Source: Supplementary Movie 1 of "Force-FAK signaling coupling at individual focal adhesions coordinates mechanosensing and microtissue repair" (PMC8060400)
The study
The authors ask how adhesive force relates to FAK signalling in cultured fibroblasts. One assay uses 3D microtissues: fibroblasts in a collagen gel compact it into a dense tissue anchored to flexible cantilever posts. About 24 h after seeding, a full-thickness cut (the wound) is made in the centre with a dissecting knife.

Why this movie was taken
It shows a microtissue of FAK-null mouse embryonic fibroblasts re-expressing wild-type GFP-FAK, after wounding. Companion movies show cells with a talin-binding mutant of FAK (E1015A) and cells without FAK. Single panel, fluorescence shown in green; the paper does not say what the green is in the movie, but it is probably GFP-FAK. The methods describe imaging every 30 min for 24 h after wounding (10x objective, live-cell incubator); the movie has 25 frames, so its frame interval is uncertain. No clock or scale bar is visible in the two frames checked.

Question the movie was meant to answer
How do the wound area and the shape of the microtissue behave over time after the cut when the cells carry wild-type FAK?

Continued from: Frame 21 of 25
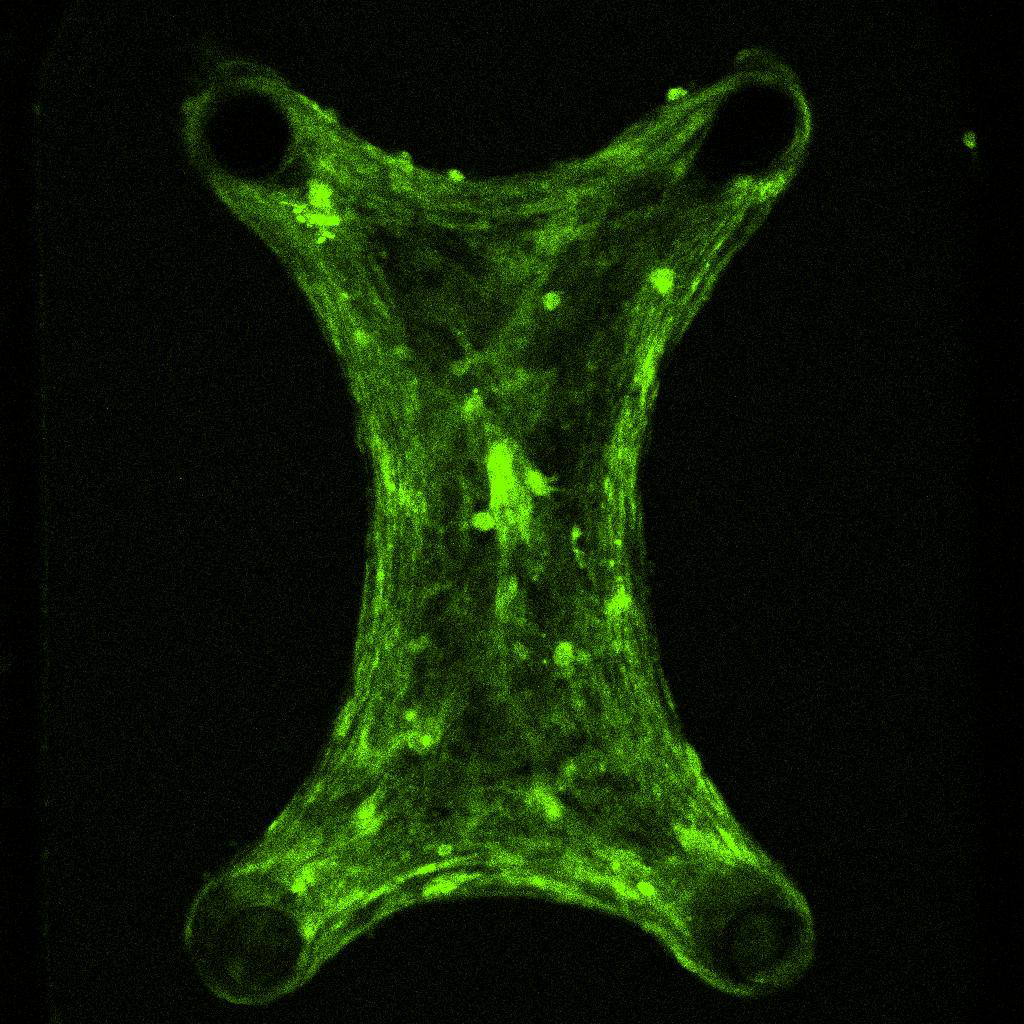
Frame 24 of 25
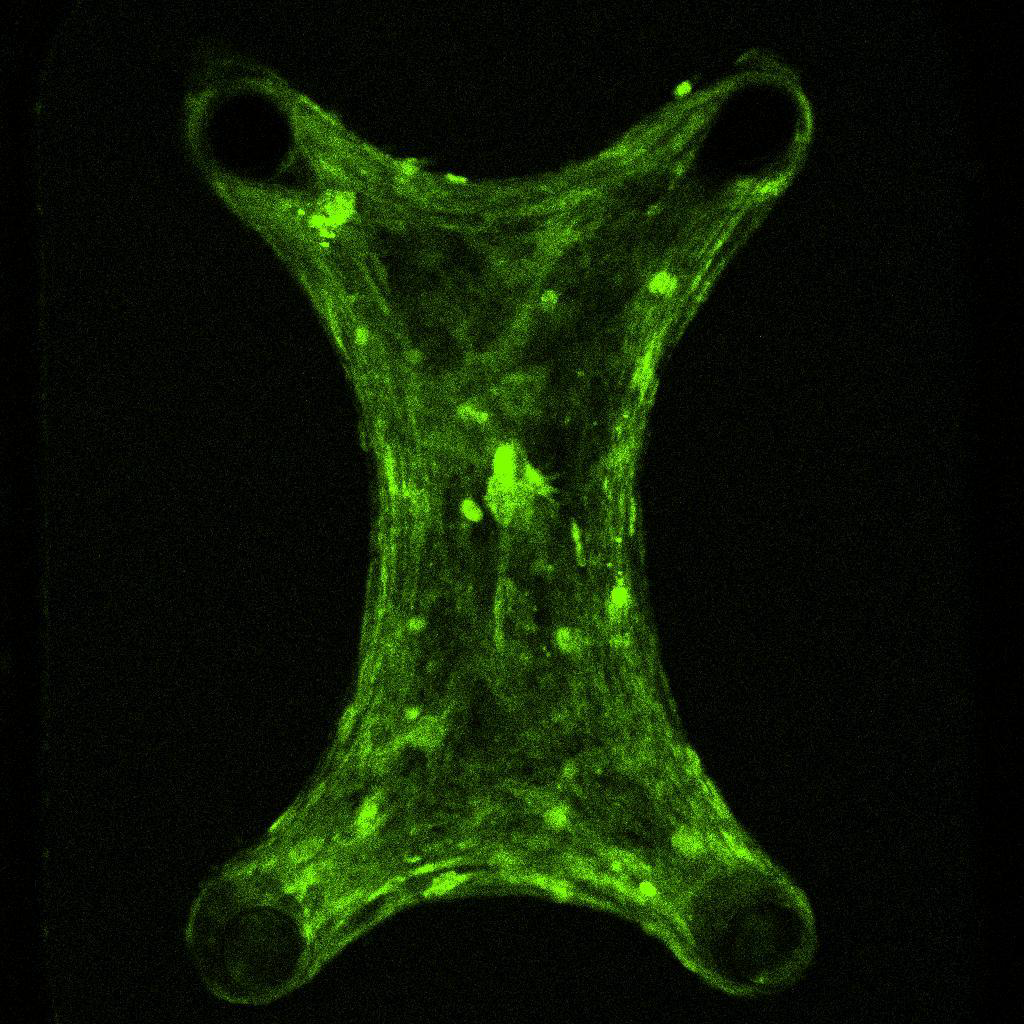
The repair is nearing a steady overall shape, while its cells continue to exchange partners. The pointed cell broadens against the column at the first step and the two then stay merged, with fine spikes still reaching toward the side band. The column's tail draws up into a taper, so the mass becomes shorter and more wedge-like, probably by contraction and packing. The flank cell separates on the opposite side, turning oval and moving away across a dark cleft. It shows no sign of dividing, so release and repositioning now look more likely.

Other cells align with the tissue's long axis. A lateral cell resolves into a slim rod, and the dim cell below the column thins into a longer strand, as expected where tension guides spreading. In the far half, one round cell flattens into a broad, dim shape, probably re-adhering. Sparse tissue remains between the pointed cell and side band. The waist narrows by only about 2%, half the previous amount, and the posts hardly move, so compaction is slowing and remodelling is mainly local.

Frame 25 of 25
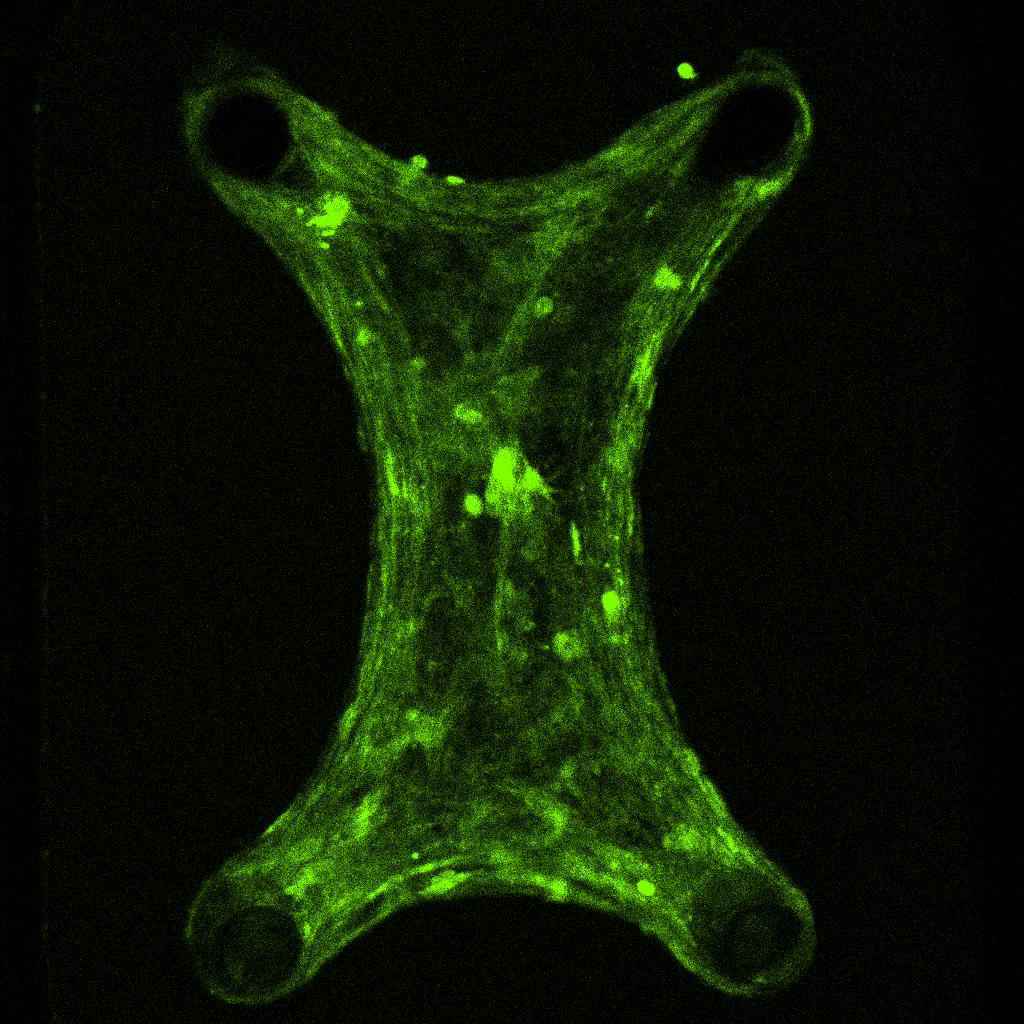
The tissue ends the movie with its overall form intact and most of the wound bridged, while single cells keep remodelling the repair. The waist narrows by no more than about 1% in this step and the posts do not visibly move, so cell-generated tension and post resistance appear close to balance, though compaction may not be finished.

The central mass shortens slightly as its tail draws up further. A fine strand now runs more clearly from its base into the elongated dim cell, probably a cell process or aligned cells and collagen along the line of tension. The flank cell rounds up and sits slightly nearer the mass, so its earlier departure was not sustained. Near the far concave edge, a compact cell gives way to a broader, curved shape, consistent with spreading, though a focus change could contribute.

Sparse tissue beside the pointed cell remains, so the repair is not uniform. Overall, closure was mostly early, followed by slow compaction without collapse. The compaction itself is no sign of FAK function, because the companion tissues with mutant FAK or none narrow just as much. What sets this tissue apart is that no clear hole remains, as both companions still have one in their last frame; with one tissue of each kind, that fits a role for wild-type FAK in filling the gap but does not prove it.

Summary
Fibroblasts pull on collagen through integrin adhesions and actomyosin, and the posts resist, so the tissue holds itself in tension. After the cut, the side bands stayed continuous while margin cells and the contracting sheet refilled the hole. Most open area was lost by frame 6, leaving a slit and smaller pockets. By frame 9 cells had joined in a bridge along the tissue's long axis. It thickened through frame 15, then gathered into a compact, wedge-shaped mass by frame 25, with a fine strand running from its base. Meanwhile the waist narrowed by about 30% in all: roughly 11% by frame 6, 22% by frame 15 and 28% by frame 21, so it slowed but never quite stopped. The posts moved little. Individual cells kept rounding, spreading and moving.

If frames are 30 min apart, frames 6, 15 and 25 fall about 2.5, 7 and 12 h after the first; if 25 frames span 24 h, about 5, 14 and 24 h. The label shows where cells are. It may not be GFP-FAK, since the FAK-null companion tissue is equally bright.

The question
The wound closes quickly, then slowly and unevenly. The central gap of frame 1 is mostly filled by frame 6. Small openings remain in frame 15, and sparse tissue persists beside the pointed cell in frame 25. The microtissue stays anchored to all four posts and keeps its four-cornered form, but not its exact dimensions: its waist narrows and its end edges bow further inward. In the companion movies the waist narrows by the same 29% or so, yet a smooth-edged hole persists to the last frame, at roughly 8% of its first area with E1015A FAK and 20% without FAK, where it stops shrinking after about frame 12. The difference is therefore in filling the gap, not in overall compaction. With one tissue of each kind and differently shaped cuts, this fits a role for FAK and its talin binding but does not prove it. Exact area, closure through the depth and real rate are answered only partly.

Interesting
First, the wound was bridged lengthwise and broken into pockets, with no continuous contractile ring visible. Both companion wounds, and gaps in 3T3 microtissues (PMC4799373), instead became smooth ellipses; in the 3T3 tissues collagen contraction came first, then cells towed fibronectin into the gap, and a FAK inhibitor mainly hindered the later phase. Early bridging here may reflect faster gap-crossing by cells with working FAK, or just this ragged cut. I am moderately confident of the pattern and less so of the cause. Imaging F-actin, myosin, collagen and fibronectin in several wounds of matched shape would test it.

Second, several round cells later spread (one in the far half was a spindle by frame 21), while spread cells rounded up; one at the head of the column rounded, became a doublet and then two bodies by frame 16, probably by division. Rounding is therefore not always death. Blocking proliferation did not stop closure in 3T3 tissues (PMC4799373), so division need not drive the repair. I am moderately confident, though focus and overlap complicate tracking. Nuclear and death markers in z-stacks, imaged faster, would separate re-adhesion, mitosis and death.

Third, the waist narrowed by about 30% with and without FAK, while the posts moved inward by less than a tenth of their own width. Compaction may proceed without FAK and without a large rise in total force, or the posts may be too stiff to show it. In 3T3 tissues tension fell at wounding, rose to a peak at about 10 h and settled just below its starting level (PMC4799373). The narrowing is clear; the cause is speculative. Calibrated post deflection, collagen tracking, myosin inhibition and unwounded controls would distinguish these and show whether wounding contributes.

